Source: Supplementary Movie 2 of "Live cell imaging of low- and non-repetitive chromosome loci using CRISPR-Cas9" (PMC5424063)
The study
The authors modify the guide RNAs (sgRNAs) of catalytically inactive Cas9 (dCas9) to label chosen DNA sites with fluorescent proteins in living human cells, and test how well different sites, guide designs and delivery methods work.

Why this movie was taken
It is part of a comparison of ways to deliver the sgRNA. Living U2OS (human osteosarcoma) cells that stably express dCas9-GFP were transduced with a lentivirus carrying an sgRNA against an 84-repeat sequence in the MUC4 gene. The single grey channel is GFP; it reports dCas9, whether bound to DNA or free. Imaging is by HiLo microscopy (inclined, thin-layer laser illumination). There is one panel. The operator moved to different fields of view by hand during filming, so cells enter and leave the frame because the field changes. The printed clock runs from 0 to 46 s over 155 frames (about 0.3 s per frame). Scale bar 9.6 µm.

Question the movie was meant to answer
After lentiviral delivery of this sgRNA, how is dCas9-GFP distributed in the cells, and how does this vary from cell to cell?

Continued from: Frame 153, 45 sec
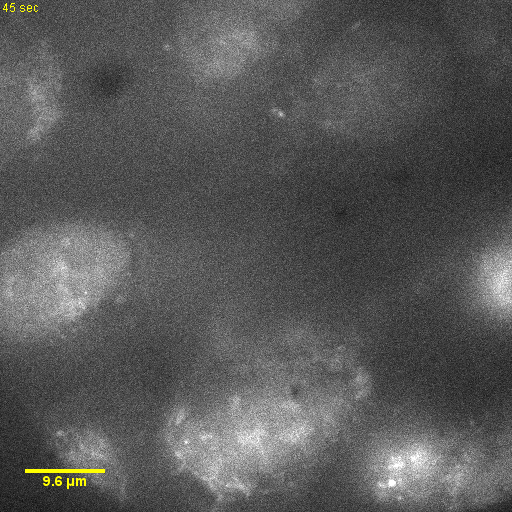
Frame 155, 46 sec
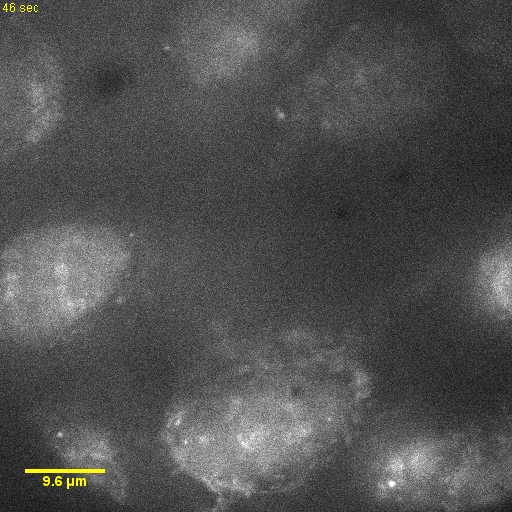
These cells hold dCas9-GFP at the same anchored sites in a nearly still field, while different depths come into focus. In the nucleus cut off at the edge, the small point disappears as the nucleolus-like patches beside it become crisper and the punctum just outside the nuclear margin, which had blurred, sharpens again in its old place. Release from MUC4 would not explain all three.

The corner cell's punctum sharpens over two frames without moving or gaining light, so part of its faintness was defocus. The broad cell keeps its point and shows a second, about 17 µm away, in the last frame only, too briefly to test. Strands around its haze resolve as a network, supporting a cytoplasmic margin. Beside the dim nucleus, one of the close pair fades, so sister loci become no more convincing.

Overall, cells combined one to three candidate foci, diffuse haze and nucleolus-like patches in differing proportions, probably reflecting variable guide-to-dCas9 ratios, though single planes undercount loci.

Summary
In these U2OS cells, the virus-delivered sgRNA directs dCas9-GFP to the MUC4 repeats, where many copies can gather into one sharp point. dCas9-GFP without guide is expected, from other work, to stay diffuse or collect in nucleoli (PMC13127363). At 0 s the central cell showed haze, nucleolus-like patches and only uncertain points. At 11 s three nuclei each held a clear pair 9 to 12 µm apart over a low unbound pool, and one had a fainter third point. Dim nuclei kept sharp points at 23 s, and up to three appeared in one nucleus around 29 s. At 39 to 40 s most nuclei were patch-rich, two of them also with points. By 46 s, haze, patches and cytoplasmic networks dominated.

These are differences between cells, because the operator moved the field. Within cells followed over seconds, points kept their spacing, as expected for chromatin-bound protein. At 17 s two points 3.5 µm apart in one nucleus took turns being visible, and at 38 s points in two nuclei vanished for one frame and returned while a different point sharpened. Such appearances and losses mostly fit changes of focus or illumination, and I saw no convincing binding or release. Haze and background also fell by about a third in some fields held for two to three seconds, so brightness cannot be compared across fields. The fixed dark zones were optical shadows.

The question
Partly answered. dCas9-GFP is distributed as nuclear haze, nucleolus-like patches and up to three candidate MUC4 points per nucleus, in proportions that differ strongly between cells. The 11 s frame shows the best labelling, 23 s shows points in dim nuclei, 39 s shows patches with few points, and 46 s shows haze with ambiguous puncta. Variable guide relative to dCas9-GFP probably contributes, but guide was not measured.

The movie cannot give a labelling efficiency: single planes miss loci, illumination is uneven, fields were hand-picked, and some puncta lie outside nuclei. Without a DNA stain, independent MUC4 probe or control lacking guide, neither locus identity nor the lentivirus's effect is established.

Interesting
Some nuclei held three candidate points, at 11, 17, 29 and 38 s. DNA FISH finds three MUC4 copies in U2OS, and dCas9 can mark three spots per nucleus (PMC8567686), so three is the expected number and the commoner pairs probably miss one allele. I am moderately confident the points are real; off-target sites or perinuclear puncta remain possible. Z-stacks followed by MUC4 DNA-FISH in the same cells would test this.

Nucleolus-like bodies sometimes looked hollow, with a horseshoe and a partly hollow chain at 40 s. dCas9-GFP may favour certain nucleolar compartments, perhaps by binding RNA. Confidence is low, since optical sectioning changes their form. Co-imaging fibrillarin and nucleophosmin, with guide levels varied, would help.

Two points lay at a nuclear side lobe at 39 to 40 s, and possible micronuclei appeared at 12 to 14, 39 and 44 s. Target chromatin might sit in blebs, and missegregated chromosomes could alter locus counts. Confidence is low: overlapping nuclei, apoptotic fragments or debris are alternatives. DNA and lamin stains, with untransduced cells compared, would separate these and show whether transduction matters.

